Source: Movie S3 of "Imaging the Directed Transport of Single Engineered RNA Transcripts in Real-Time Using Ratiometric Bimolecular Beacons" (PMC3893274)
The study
The authors test an oligonucleotide probe, the ratiometric bimolecular beacon (RBMB), for following individual RNA transcripts in living cells. The probe's reporter dye is quenched until the probe binds its target sequence.

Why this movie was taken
It is one of three representative movies of labelled RNA. The cells are living human HT1080 fibrosarcoma cells stably expressing GFP RNA with 96 tandem copies of the RBMB target site in its 3′-untranslated region. RBMBs were delivered by microporation and the cells seeded on poly-d-lysine-coated coverglass, typically 1 to 2 h before imaging. Grey shows the far-red reporter dye CF640R, not GFP; up to 96 probes can bind one transcript, so a discrete bright spot represents a single RNA. Unbound probe is designed to be dim. Single panel, wide-field fluorescence, 100× oil objective, 37°C, continuous illumination, about 3.6 frames per second; printed clock 00:00 to 00:41 (min:s). Scale bar 10 µm. A white arrow marks one spot chosen by the authors.

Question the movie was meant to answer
Can individual RNA transcripts be seen in living cells with this probe, and how, if at all, do they move over tens of seconds?

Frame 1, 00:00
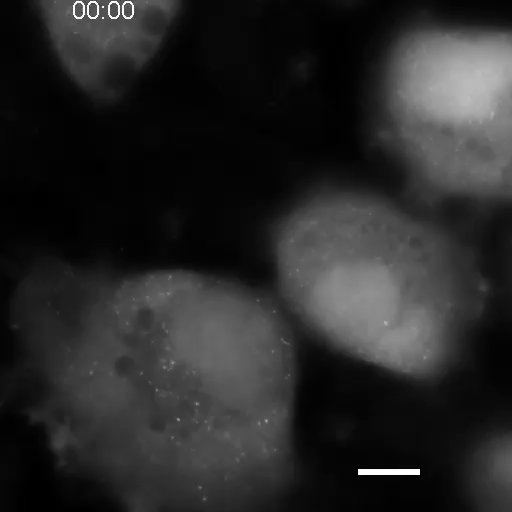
Each HT1080 cell here transcribes a GFP message carrying 96 beacon sites in its 3′-untranslated region. The transcript is made in the nucleus, packaged with proteins and exported to the cytoplasm. From other work, cytoplasmic mRNA-protein particles mostly diffuse within crowded cytosol, pause when tethered to ribosome-laden membranes or cytoskeleton, and occasionally ride motors along microtubules. Beacons that bind the repeats become unquenched, so many dyes gather on one RNA; the movie asks whether such particles can be followed and which of these motions they show.

At the start, the cells already hold many resolvable transcripts. In the large, spread cell they are scattered through the cytoplasm, densest beside the broad, smooth nucleus and among dark round bodies, probably vacuoles or lipid droplets that exclude probe. Its nucleus shows few distinct spots, consistent with largely exported RNA, though focal depth and haze could hide nuclear ones. The neighbouring cells show fewer, fainter spots over a stronger diffuse signal, brightest over their nuclei. That haze probably combines incompletely quenched or degraded probe with out-of-focus light from thick, recently seeded cells, so fewer visible spots need not mean less RNA. A short streak near the spread cell's edge may be a moving particle or adjacent ones; one frame cannot tell.

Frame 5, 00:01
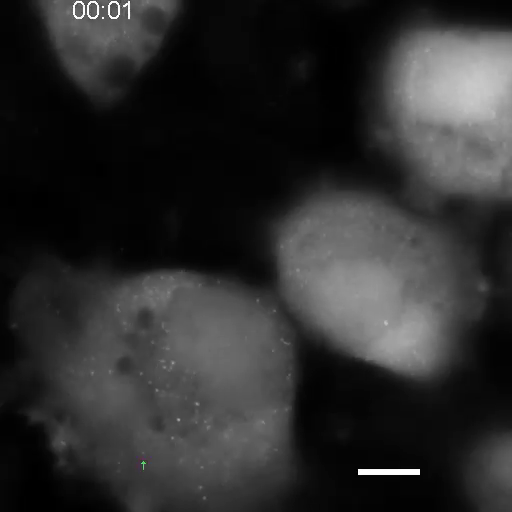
Many of the transcripts in the spread cell barely move over this first second. Several bright particles beside its nucleus, and a pair deep in the lower cytoplasm, keep their positions to within about 0.2 µm. One second cannot yet separate restraint from slow diffusion: reported cytoplasmic mRNA diffusion coefficients run from 0.011 to 2.24 µm²/s (PMC5431543), or roughly 0.2 to 3 µm in a second, and in other work a 32-repeat beacon tag slowed a transcript nearly tenfold compared with 8 repeats (PMC7702005). A 96-repeat RNA may therefore move slowly even when free. Tethering to endoplasmic reticulum or cytoskeleton could also hold it.

The haze between the RNAs changes faster than the RNAs do. Cytoplasm brightens by about a fifth in the spread cell and more in its neighbours, while nuclei gain only about 5% or less, so nuclear outlines soften as the two levels converge. The dark bodies and many spots stay in place, and the held RNAs do not brighten, so a focal shift or a burst of binding is a poor explanation. Light-driven loss of quenching in unbound, mostly cytoplasmic probe is a plausible one. The streak noted earlier stays put and now looks like neighbouring spots, not a fast runner. The newly arrowed particle is barely distinguishable.

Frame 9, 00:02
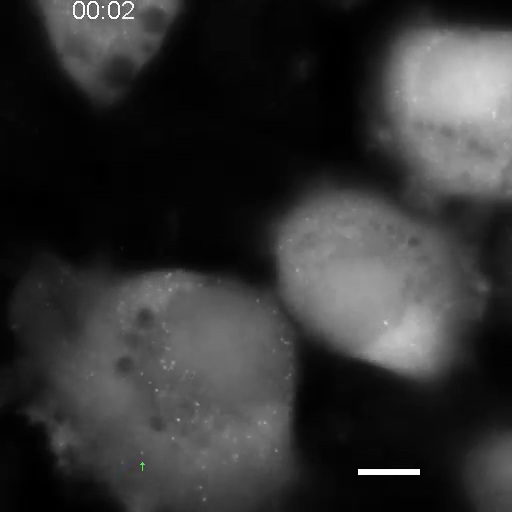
The transcripts beside the spread cell's nucleus remain held nearly in place for a second interval, which makes confinement there more likely. The cluster next to the nucleus, the bright particle below it and the deep pair keep their positions and spacing to within about 0.2 µm. That is little even for a slowly diffusing, heavily tagged RNA, but two seconds cannot exclude slow diffusion. Meanwhile, a particle in the cytoplasm away from the nucleus drops out, having moved, left focus or sunk into the haze.

The cytoplasm of every cell keeps brightening, by another 15% or so in the spread cell and more in the middle one, while nuclei gain only about 5%. Dark round bodies that exclude probe therefore stand out better in the middle cell, and the lower border of the spread cell's nucleus blurs as cytoplasm and nucleus approach the same level. The held RNAs themselves do not brighten. This pattern fits unbound cytoplasmic probe becoming less quenched, probably through illumination, better than new transcription or export.

The arrowed particle now shows as a small, distinct spot; it shifts only a few tenths of a micrometre, with no sign yet of a directed run.

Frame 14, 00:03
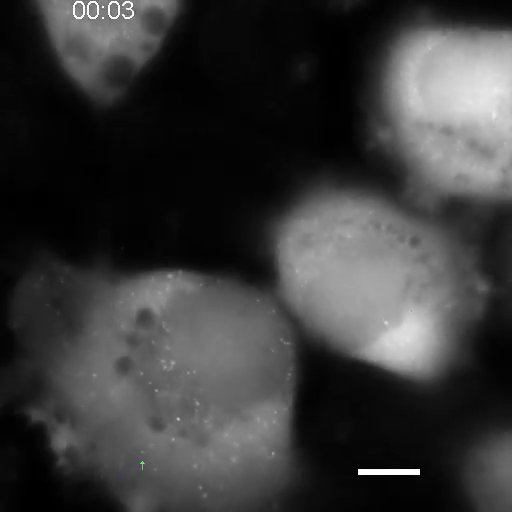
The RNAs in the spread cell now separate into held and more mobile particles, suggesting that transcripts in one cytoplasm experience different restraint. The cluster beside the nucleus and the bright particle below it stay put for a third second. One member of the deep pair, however, appears roughly half a micrometre closer to its partner, and a particle near the lower right margin is displaced by just under a micrometre. Steps this size fit local diffusion of an untethered mRNA-protein particle and need no motor. So the earlier view that the deep pair was confined holds only for one of its members.

Several RNAs below the nucleus lose contrast because the cytoplasmic haze around them keeps rising, by about 14% in the spread cell, while the held RNAs keep nearly the same signal of their own. The lower nuclear border reappears with the contrast reversed: cytoplasm there now outshines the nucleus. In the middle cell the rising haze likewise outlines a row of dark bodies. Fading here is therefore largely loss of contrast, not evidence of RNA decay. The arrowed particle stays faint and nearly in place, so its behaviour remains unresolved.

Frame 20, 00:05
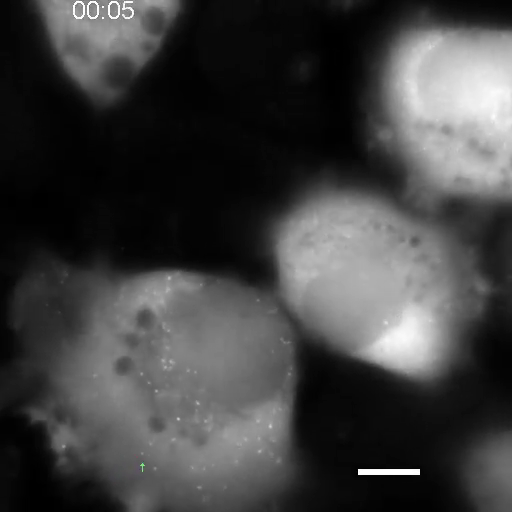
The transcripts beside the spread cell's nucleus are still held after another second or so: the cluster and the bright particle below it keep their places. Such persistence favours attachment, caging or very slow diffusion over brief pauses, though these frames cannot identify an anchor. In the cytoplasm near the lower right margin, the spots rearrange more, with some brightening and others dimming or shifting by about a micrometre. Local diffusion plus movement through the focal plane could produce this, and no particle shows a sustained run. One deep-pair member stays near its position while the other becomes too faint to follow confidently.

The nuclear-to-cytoplasmic balance of beacon signal is now reversing. Cytoplasm has climbed to the level of the nucleus or just above it in the spread and middle cells, and the middle cell's nucleus gains a clear lower-left border. Nuclear signal is itself still rising slightly, so the reversal comes from faster cytoplasmic brightening, not from probe leaving nuclei. The strongest signal is a cytoplasmic wedge in the middle cell, where abundant probe or greater thickness could contribute; a bright spot at its edge stays put. The arrowed particle remains faint, shifting only about 0.2 µm.

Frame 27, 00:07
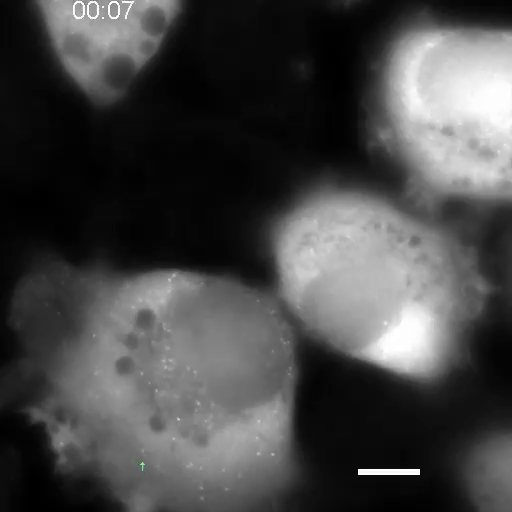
The spread cell keeps its transcripts beside the nucleus restrained through seven seconds. The cluster and the bright particle below it hold their positions, though several spots lose contrast. Near the lower right margin the RNA pattern rearranges again: some spots fade and others become distinct within a micrometre or two. Local diffusion and passage through focus fit this better than transport, since no particle can be followed along a steady path. The arrowed RNA remains faint and within about half a micrometre of where it began.

The nuclei of the spread and middle cells now stand out as dimmer than their cytoplasm. Cytoplasmic haze in the spread cell has doubled since the start, whereas nuclear signal has risen only by about 30%, so probe has not visibly left the nuclei. The likeliest source is quenched probe already in the cytoplasm that becomes fluorescent under illumination; RBMBs carry a double-stranded domain with a UU overhang that drives nuclear export (PMC3753654). New RNA binding should also brighten the RNAs, but the held ones have lost nearly a fifth of their own signal, probably by bleaching. Rising haze and falling spot signal together hide RNAs that are still in place.

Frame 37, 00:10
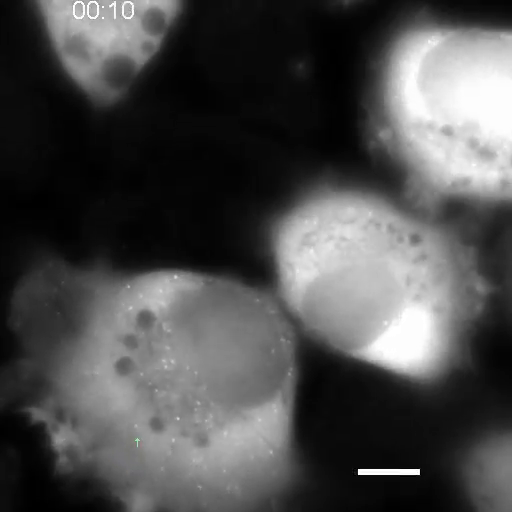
The arrowed transcript has switched from near-standstill to a directed run, probably as cargo of a microtubule motor. The spot itself advances about 4 µm from the lower cytoplasm in a little under 3 s, drawing level with the dark body below the nucleus. The path is nearly straight, without visible reversal, starting slowly and peaking near 1.9 µm/s. Other work reports such speeds for dynein and kinesin; free mRNA-protein particles usually diffuse too slowly to make this persistent displacement likely. The run is oblique, bringing the RNA only about 2.5 µm nearer the nuclear centre. If microtubule minus ends lie near the nucleus, that would lean toward dynein, but neither tracks nor motors are labelled.

Bulk cytoplasmic flow is unlikely, because the perinuclear cluster and bright particle below it stay put. The same RNA construct can therefore be held or transported within one cell. Meanwhile the cytoplasmic haze rises further in every cell and the held RNAs dim, so spots are harder to see even where they have not moved; this continues to fit unquenching of free probe plus bleaching of bound probe.

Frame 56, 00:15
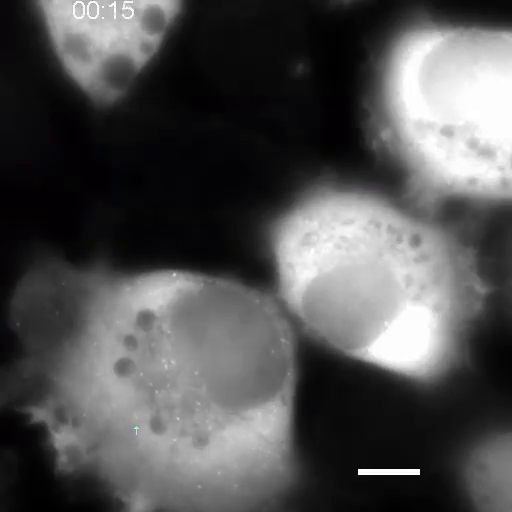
The arrowed transcript has ended its run and entered a stationary phase. It advances a further 1.7 µm or so over the next 2 s, slowing to a stop by about 00:12, then stays within about 0.4 µm until 00:15. The spot is fainter and somewhat smeared but can still be made out beside the marker, so the pause is visible in the RNA itself. A stalled motor, an obstacle or a new tether could hold it; release into slow diffusion is also possible, since a large, heavily tagged RNA might wander only a few tenths of a micrometre in 3 s. It stops beside a dark body, roughly 10 µm short of the nucleus and the held perinuclear cluster, so the run did not deliver it to that cluster.

The cluster and the bright particle below it stay put, while many spots elsewhere dim or disappear. Cytoplasmic haze levels off at about 2.3 times its starting value, as nuclear signal plateaus at about 1.3 times, and the held RNAs have lost about a third of their signal. A brighter background around bleaching RNAs explains most of the disappearances; RNA loss need not be invoked.

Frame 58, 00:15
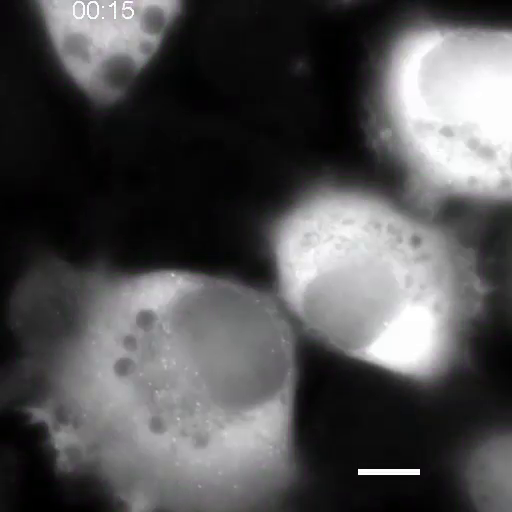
The RNAs in the spread cell keep their separate behaviours over this roughly half-second step, with no new transport visible. The cluster beside the nucleus and the string of spots below it hold their places, as does a spot at the cell's upper edge. Lasting attachment or caging therefore remains the best reading for these transcripts. In the lower cytoplasm two spots stay put while one between them fades, and others become more distinct toward the right margin. Local diffusion through the focal plane could do this, but image re-encoding here also alters faint spots, so I would not count these as RNA gained or lost.

The authors' arrow disappears. A weak blur remains where the transported RNA had paused, consistent with the RNA still resting there but too indistinct to identify with confidence. Its track ends without showing its fate: it may stay, leave focus, bleach or sink into the haze. Nothing here shows it being degraded, released or restarted.

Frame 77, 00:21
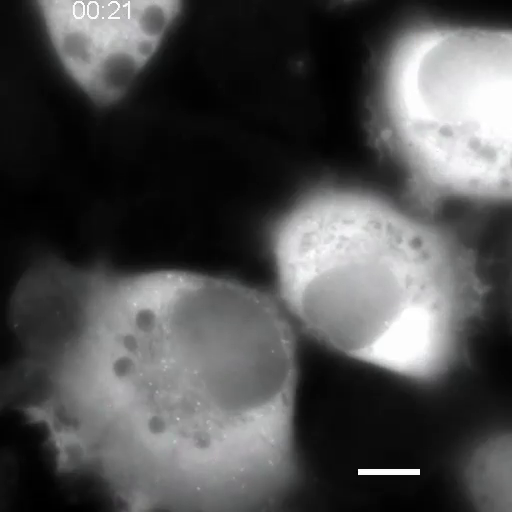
The RNAs in the spread cell's lower cytoplasm now also include longer-held particles: two well-separated spots stay within about 0.3 µm of their earlier positions after nearly six seconds. An mRNA-protein particle at the slow end of published cytoplasmic values (0.011 µm²/s; PMC5431543) would move about half a micrometre in that time, so restraint may extend beyond the perinuclear region, but slow diffusion of these heavily tagged RNAs is nearly as good an explanation.

The perinuclear group keeps its place, but its membership changes. A core beside the nucleus persists, upper spots dim, and others become distinct near the lower dark bodies. "Held" therefore describes the group better than every RNA in it. In the dim lobe at the cell's far side, a spot remains within about 0.2 µm of where it has been since the first seconds, so it is a long-resident RNA, not a new arrival.

Beacon signal has passed its peak in all the cells and begins to fall, by about 6% over the spread cell's nucleus and 3% in its cytoplasm. Nuclei are now clearly darker than cytoplasm, so their borders look sharper without any need for refocusing. Bleaching is starting to outweigh unquenching. No new directed run is evident.

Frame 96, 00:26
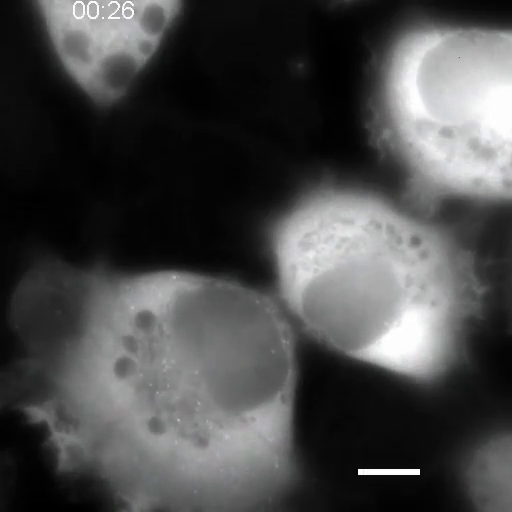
The RNAs beside the spread cell's nucleus stay restrained for another five seconds: the core group holds its place near the nuclear border, as does a spot at the cell's upper edge. Tethering or caging in this region therefore lasts through most of the movie so far, although several individual members still fade or reappear. Of the two longer-held particles in the lower cytoplasm, one is now faint and lies roughly 0.7 µm from its last position, so it was slowed more than fixed, and the other can no longer be identified. Neither makes a run, so I would not infer transport or decay.

The beacon signal declines gradually in every cell, by about 8% in the spread cell's cytoplasm and slightly more over its nucleus. The shrinking bright areas in the neighbours, including the middle cell's wedge, reflect falling signal dropping below display saturation, not probe moving out. Photobleaching under continuous illumination explains this steady, shared loss and the further dimming of the RNAs. No new directed run can be followed.

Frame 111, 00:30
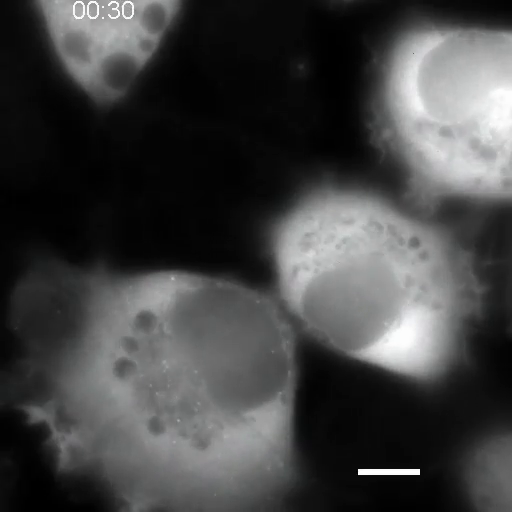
The RNAs in the spread cell stay mostly restrained for another four seconds, with no directed run to follow. Several spots between the dark bodies and the nucleus keep their places, as do one at the cell's upper edge and a few along the far nuclear margin, within about 0.3 µm. One spot lies just inside that nuclear outline; it could be nuclear RNA or cytoplasmic RNA above or below the nucleus, which wide-field imaging cannot separate. A spot in the dim lobe also holds, so restraint extends well away from the perinuclear region. Other perinuclear spots fade or emerge without traceable paths, probably through small movements in depth on top of bleaching.

All the cells keep losing beacon signal, the spread cell as much as its bright neighbours, while nuclear borders stay sharp. The middle cell's wedge shrinks and the upper-right cell's saturated cytoplasm begins to show internal texture, which supports photobleaching over probe redistribution. Individual RNAs therefore become harder to follow without necessarily being degraded.

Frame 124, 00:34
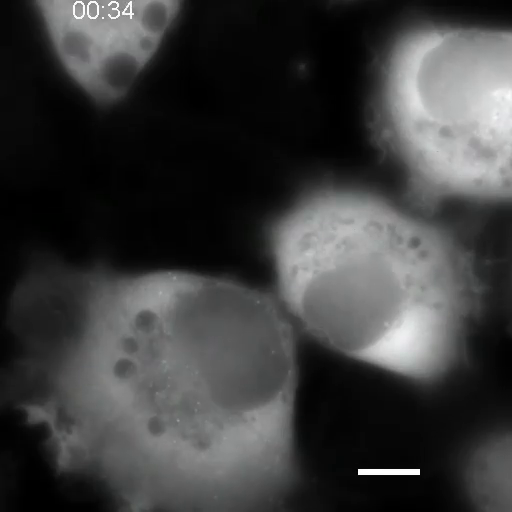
The RNAs in the spread cell stay restrained for another four seconds, and again none makes a directed run. Several spots between the dark bodies and the nucleus, including a close pair below mid-nucleus, keep their places and spacing within about 0.2 µm. The spot inside the nuclear outline also holds, and has stayed within about 0.4 µm of the same place since the movie began. Even slow free diffusion would probably have carried it farther over 34 s, so it is more likely anchored, whether in the nucleus, at its envelope or in cytoplasm over it. The lobe's spot fades without a traceable path, so its fate is unknown.

Every cell keeps losing beacon signal gradually, as expected from photobleaching. In the upper-right cell, the formerly saturated cytoplasm beside the nucleus now resolves into bright granules. They probably became visible as the glare fell rather than forming now. They could be clustered transcripts or probe trapped in vesicles; brightness alone cannot identify single RNAs there.

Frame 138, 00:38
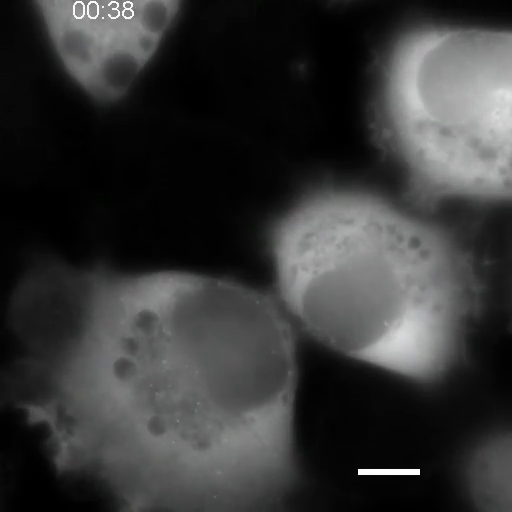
The RNAs between the spread cell's dark bodies and its nucleus remain restrained for about four more seconds. The spot beside mid-nucleus and the close pair below it shift no more than a few tenths of a micrometre, and no particle makes a directed run. Persistence this late in the movie favours lasting attachment or caging over chance pauses, but the anchor is still unseen. The spot inside the nuclear outline is dimmer but still detectable at the same place, which extends the evidence that it is anchored. Deep in the lower cytoplasm, one spot becomes distinct near another that stays put. No path leads to it, and a faint signal was already present there, so movement into focus is likelier than transport or synthesis.

Beacon signal again falls gradually in every cell, in the upper-right cell's cytoplasm and the middle cell's wedge alike, while nuclear borders hold. That continues to fit photobleaching, which limits how long each RNA can be followed.

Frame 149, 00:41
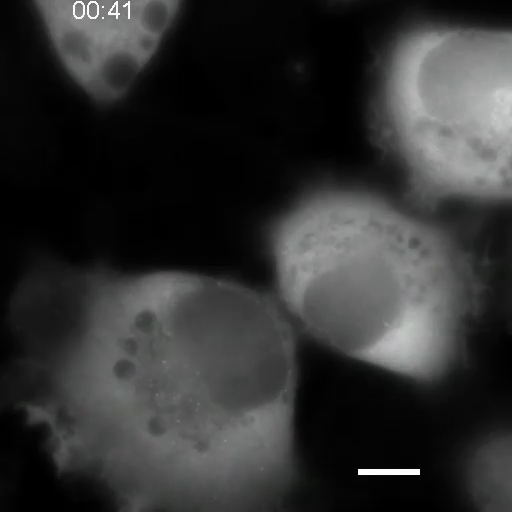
The RNAs between the spread cell's dark bodies and its nucleus end the movie still restrained. The spot beside mid-nucleus and one near the lowest dark bodies keep their places to within a few tenths of a micrometre, while the close pair stays in position but fades. In the lower cytoplasm, the two spots noted last time fade and another emerges about 7 µm away toward the right margin. The first of them is still in place for about a second and a half after the new one appears, so they are different RNAs and this is not a second motor run.

Every cell loses a little more beacon signal, consistent with continued bleaching; the held RNAs now keep only about a sixth of their starting signal.

Over 41 s, then, many transcripts stayed tethered, caged or very slow, some made small diffusion-like shifts, and one clearly ran, probably on a motor, before pausing. Such runs therefore seem rare and brief here, though rising haze, fading and focus limit how many could be detected. The anchors and motors remain unidentified.

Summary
HT1080 cells carry GFP transcripts whose many bound beacons make single RNA-protein particles visible. From 00:00, the spread cell's cytoplasm holds many, densest beside the nucleus. Several there stay within about half a micrometre until 00:41, and one creeps by about 0.8 µm, so they are probably tethered or caged. Others shift by up to about a micrometre between 00:02 and 00:07, consistent with local diffusion. The arrowed RNA hardly moves until 00:07, runs nearly 6 µm obliquely inward by about 00:12, peaking near 1.9 µm/s and probably on a microtubule motor, then pauses until its marker ends near 00:15.

The diffuse signal also changes. It is brightest over the nuclei at 00:00; by about 00:16 the spread cell's cytoplasm has brightened about 2.3-fold but its nucleus only about 1.3-fold, so nuclei become darker than cytoplasm, crossing over near 00:05 in the spread and middle cells. Cell structures do not shift or defocus, and held RNAs dim throughout, so refocusing or new binding explains this poorly. Light-damaged quenchers unmasking unbound probe is plausible. Afterwards signal falls in all cells, consistent with bleaching.

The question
The movie answers partly. Discrete particles are clearly visible in living cells, best in the first five seconds, and their motion differs: sustained restraint (00:00 to 00:41), small diffusion-like shifts (00:02 to 00:07) and one directed run followed by a pause (00:07 to 00:15). The run is convincing, because the spot itself can be followed; it is fainter during the pause. Most followable RNAs move little: the typical displacement in one second is about 0.15 µm. Later work with the same kind of probe likewise describes this construct's cytoplasmic motion as switching among Brownian, sub-diffusive and directed (PMC7702005).

The movie does not itself prove that each spot is one RNA, since it has no probe-only or independent RNA label. In related work, cells lacking the repeats showed only a few spots (PMC3753654). Rising haze, bleaching and focal depth prevent estimating how common each motion is, and neither anchors nor motors are labelled.

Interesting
1. The nuclear-to-cytoplasmic contrast reverses within 15 s. Two companion movies show the same early rise, faster in cytoplasm than in nuclei, and later fall, so it probably belongs to probe and light rather than to this field's focus. Quencher damage in a cytoplasmic pool of unbound probe could cause it; dye photophysics could contribute. I am confident of the reversal, unsure of its chemistry. Test: vary light dose, compare intermittent illumination, and use unquenched probe.

2. Some RNAs stay beside the nucleus for 41 s. Ribosome-mediated attachment to endoplasmic reticulum, or cytoskeletal caging, could hold them. The label may add to this: 32 repeats slowed a transcript nearly tenfold compared with 8 (PMC7702005). Yet even the slow end of published cytoplasmic diffusion (0.011 µm²/s; PMC5431543) would give more than a micrometre in 41 s. I am confident of the restraint, unsure of the anchor; GFP lacks a signal sequence, so ER attachment is not a given. Test: label ER, add puromycin or latrunculin, and shorten the repeat array.

3. Two neighbours concentrate signal beside the nucleus, as the middle cell's wedge and, by 00:34, the upper-right cell's granules. These could be endolysosomes holding delivered or degraded probe, or simply thicker cytoplasm in the wedge. Confidence is low. Test: co-image LAMP1, the beacon's reference dye and RNA FISH, including cells lacking target sites.

